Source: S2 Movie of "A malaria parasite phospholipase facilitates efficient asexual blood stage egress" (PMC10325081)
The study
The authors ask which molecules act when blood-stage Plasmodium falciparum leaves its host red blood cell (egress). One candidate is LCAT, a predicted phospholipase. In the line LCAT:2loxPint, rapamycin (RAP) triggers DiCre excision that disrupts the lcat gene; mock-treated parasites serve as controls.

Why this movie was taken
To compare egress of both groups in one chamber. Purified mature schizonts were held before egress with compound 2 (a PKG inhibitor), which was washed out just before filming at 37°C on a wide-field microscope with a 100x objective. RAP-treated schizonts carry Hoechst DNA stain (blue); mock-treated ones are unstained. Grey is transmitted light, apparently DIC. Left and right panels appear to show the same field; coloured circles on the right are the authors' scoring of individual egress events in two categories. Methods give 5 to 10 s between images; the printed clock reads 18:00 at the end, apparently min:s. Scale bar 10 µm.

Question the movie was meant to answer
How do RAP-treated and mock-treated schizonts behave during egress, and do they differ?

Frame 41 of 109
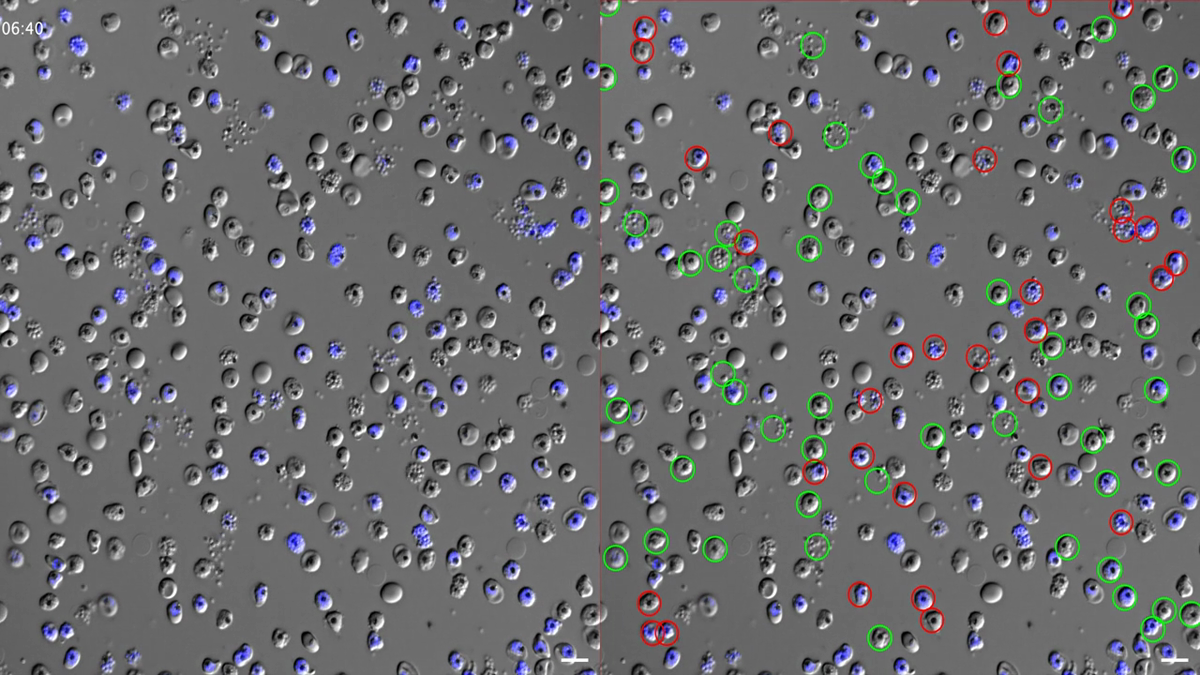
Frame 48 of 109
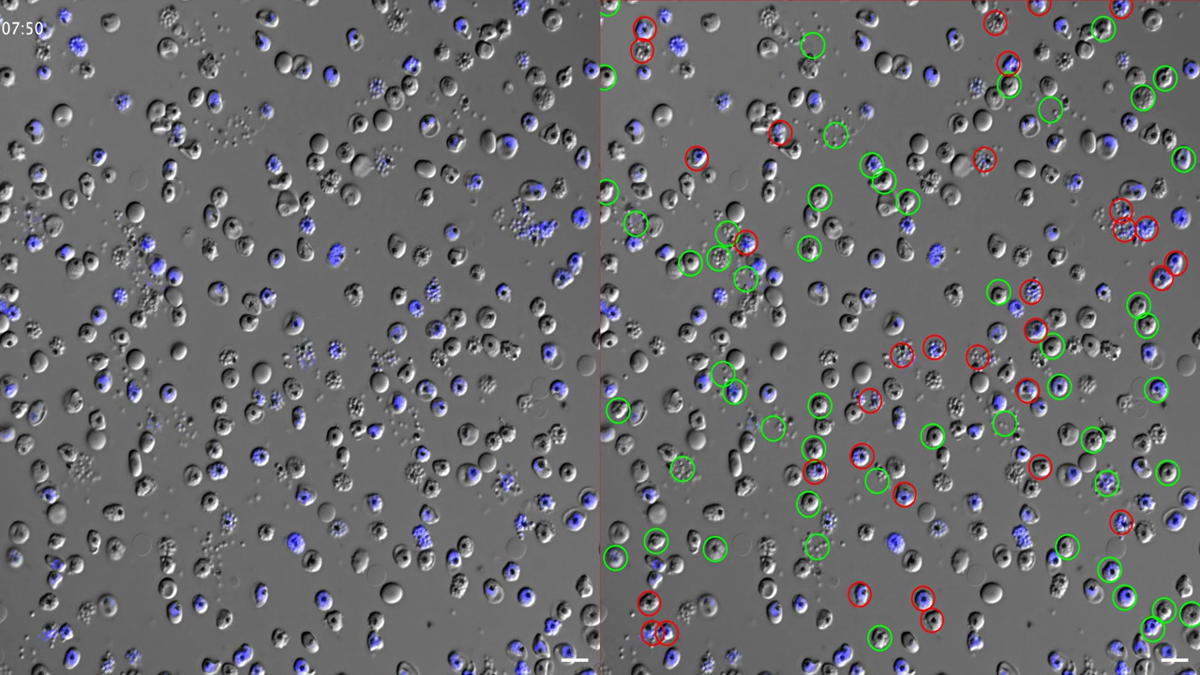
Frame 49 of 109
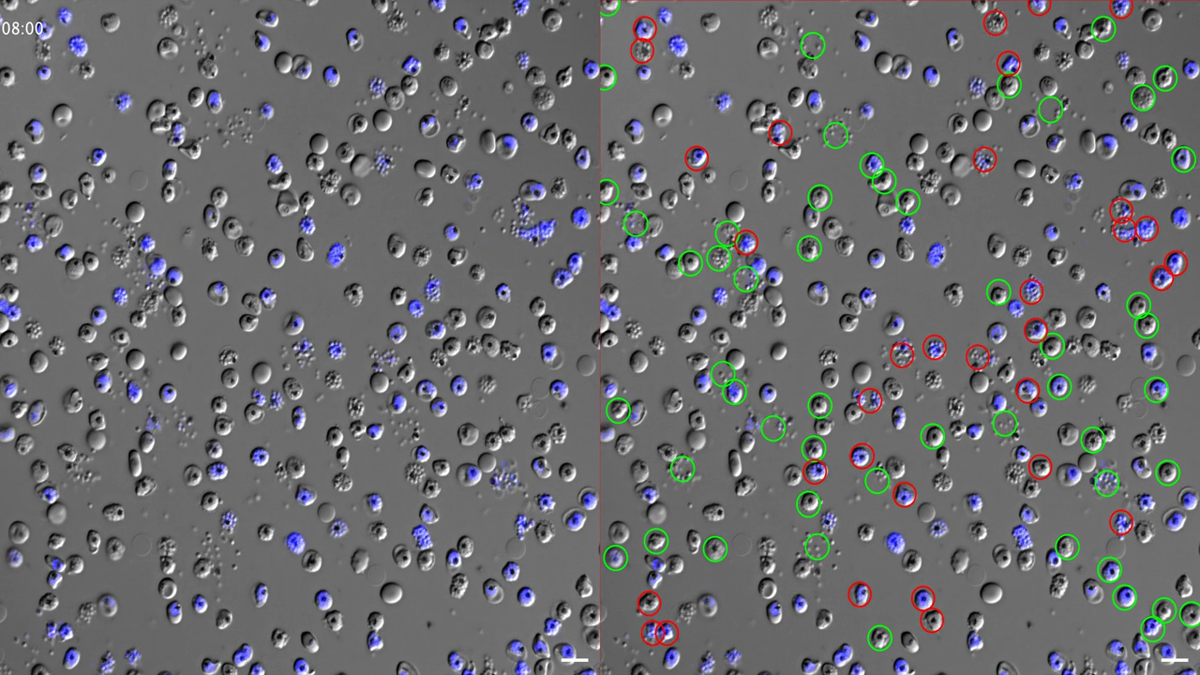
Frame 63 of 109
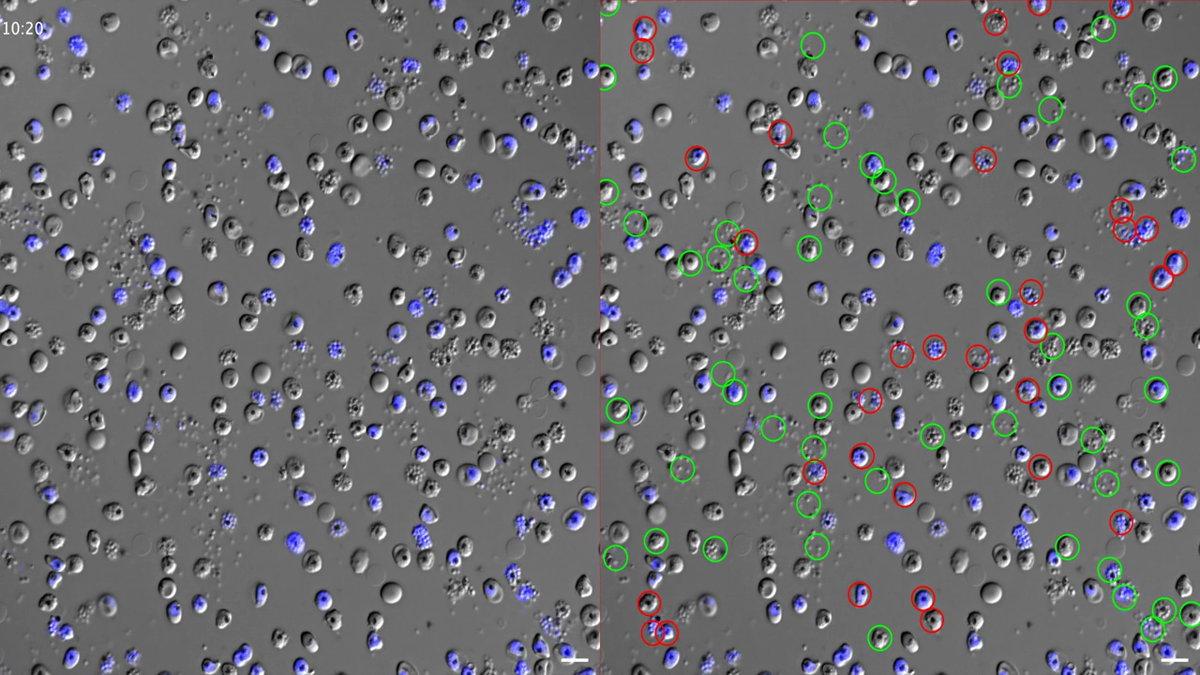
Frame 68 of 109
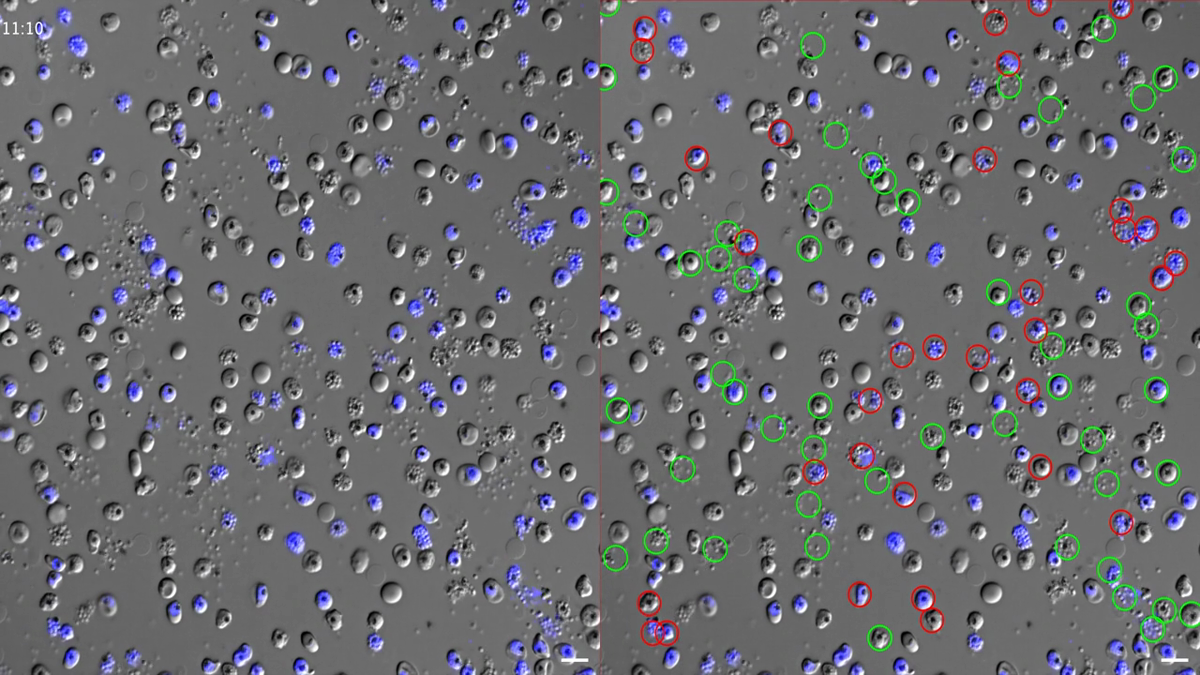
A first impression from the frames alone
Merozoites from one mutant schizont join neighbouring rosettes in a shared aggregate that lasts about twelve minutes. After the compact member bursts by about 05:50, its merozoites spill among two existing rosettes. Some move outward, but many settle into one Hoechst-stained mass. It looks like a bar at first, then a crescent, and is more compact late in the movie. Merozoites well outside their old cell outline cannot still be held by their own closed host membrane. For this aggregate, the frames favour sticky merozoites or an open membrane sheet. A failed host-membrane rupture alone would not explain it. The shape changes suggest a flexible tether. The tether's identity is inference.

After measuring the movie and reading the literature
Burst mutant neighbours touch; true merging unproven
When three neighbouring malaria-infected cells of a phospholipase mutant burst, the loose swarm from one came to lie against a neighbour's clump for at least 12 minutes, which fits the poor dispersal that the paper already reports; whether any parasites stuck to those of another cell cannot be told from this movie.

The test that would settle this, two mutant populations in different dyes with a membrane label, cannot be run on these data. The three cells share one dye. Everything below on the trio rests on one trio in one movie.

Malaria merozoites normally scatter when their host red cell ruptures; mutants lacking the phospholipase LCAT scatter poorly. The first reader saw merozoites from one mutant join neighbours in a shared aggregate.

The spill is real. The right cell is a rosette by frame 30, the top one by frame 32, and the middle cell bursts between frames 35 and 36. Stain in the middle cell's old outline falls from 0.52 to 0.18 of a reference cell, and two stained patches connect by frame 41. A closed host membrane no longer holds these merozoites. The contact lasts to the end, at least 11.8 min.

The shared mass is not shown. The right rosette's footprint keeps 0.48-0.54 of the reference stain to frame 89. It is almost still (correlation 0.87-0.95) while the middle swarm moves (0.32-0.43), and the stained bridge is lost at some frames and thresholds. Stain is refreshed only every fourth frame with changing gain.

Three measurements point the other way. Motion changes across the border as a gradient, and the still zone spreads left by about 4.6 um; late, the right footprint loses a little stain as the middle gains some. Limited settling of middle-cell merozoites onto the clump, or limited exchange, is therefore possible.

In the same field, 4 of 4 stained/unstained contacts found by eye at frame 109 keep a visible colour border. They join mutant with mock cells, so they do not test mutant-mutant sticking. At least one unstained group also looks joined. One small group of settled merozoites stays immobile, so staying nearby does not need stickiness; the mobile yet confined middle swarm does need some explanation. A loose membrane remnant would fit, but is untested.

The paper reports these clumps, circles all three cells red, shows a clump at 820 s and clumps at 45 min, and finds rescue by shaking. It infers at least partly ruptured membranes. SERA5-null clusters carry host-membrane fragments, the nearest precedent. What remains is contact between neighbours' products, which poor dispersal would predict.

Verdict: spill and contact confirmed in 1 of 1 trio; merging and cross-parent adhesion not shown and not excluded.

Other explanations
1. Each cluster held by its own ruptured, incompletely fragmented membrane, an open net (about 55%; a possible mechanism within the best explanation, so not additive). For: mobile but confined group; WGA-labelled host-membrane fragments on SERA5-null clusters; the paper infers rupture, with release by shear. Against: nothing direct; untested, no membrane label.

2. Merozoites sticking across parents (about 15%). For: contact for at least 11.8 min; still zone spreads left by about 4.6 um. Against: no visible stain gain in the right footprint, different motion, bridge opens at some thresholds, many merozoites leave. The 4 unmixed two-colour contacts do not test mutant with mutant.

3. Overlap in projection only (about 10%). For: single wide-field plane. Against: groups are resolved side by side.

4. Closed, unruptured host membrane around the middle cell (under 5%). Against: its merozoites leave the old outline at frames 36-37. The first reader is right here; the paper does not claim a closed membrane.

5. Display artefact: rejected for the DIC spill, partly true for the sudden blue bar and late compaction.

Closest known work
PMC10325081 (source, opened): same clumps, same movie. Left over: contact between the products of neighbouring cells, seen here in 1 trio. 

PMC5500368 (SERA5, opened): nearest outside paper. Same: merozoite clusters in ruptured, incompletely fragmented membranes, WGA fragments on clusters, shaking helps. Differs: another gene, earlier rupture, clusters disperse over minutes, single-cell clusters in the passages read. What is left as new is at most the cross-parent contact, with no shown mechanism. 

PMC4608996 (MSP1 and spectrin, opened for cluster terms, no match). 

PMC4364735 (phospholipase and liver-stage vacuole rupture; abstract only). 

Searches for merozoite-merozoite adhesion after egress returned no matching paper.

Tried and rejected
Hoechst totals in left and right halves as a transfer test: right half rises 0.59 to about 1.0, but a fixed line counts the abutting middle group; the original footprint shows no gain. A sharp border between two motion domains, claimed from the kymograph, was withdrawn: by column it is a gradient that shifts left. Motion at all detected circles (23 red, 51 green): the trio-centred window is 0.52, third lowest of 23 red (median 0.88; green 0.80), but several green sites are equally mobile and windows include intact or empty areas, so no group comparison is claimed. 'DIC area' in a check included intact neighbours and was not used. Side-by-side groups in S1 were viewed, not counted.

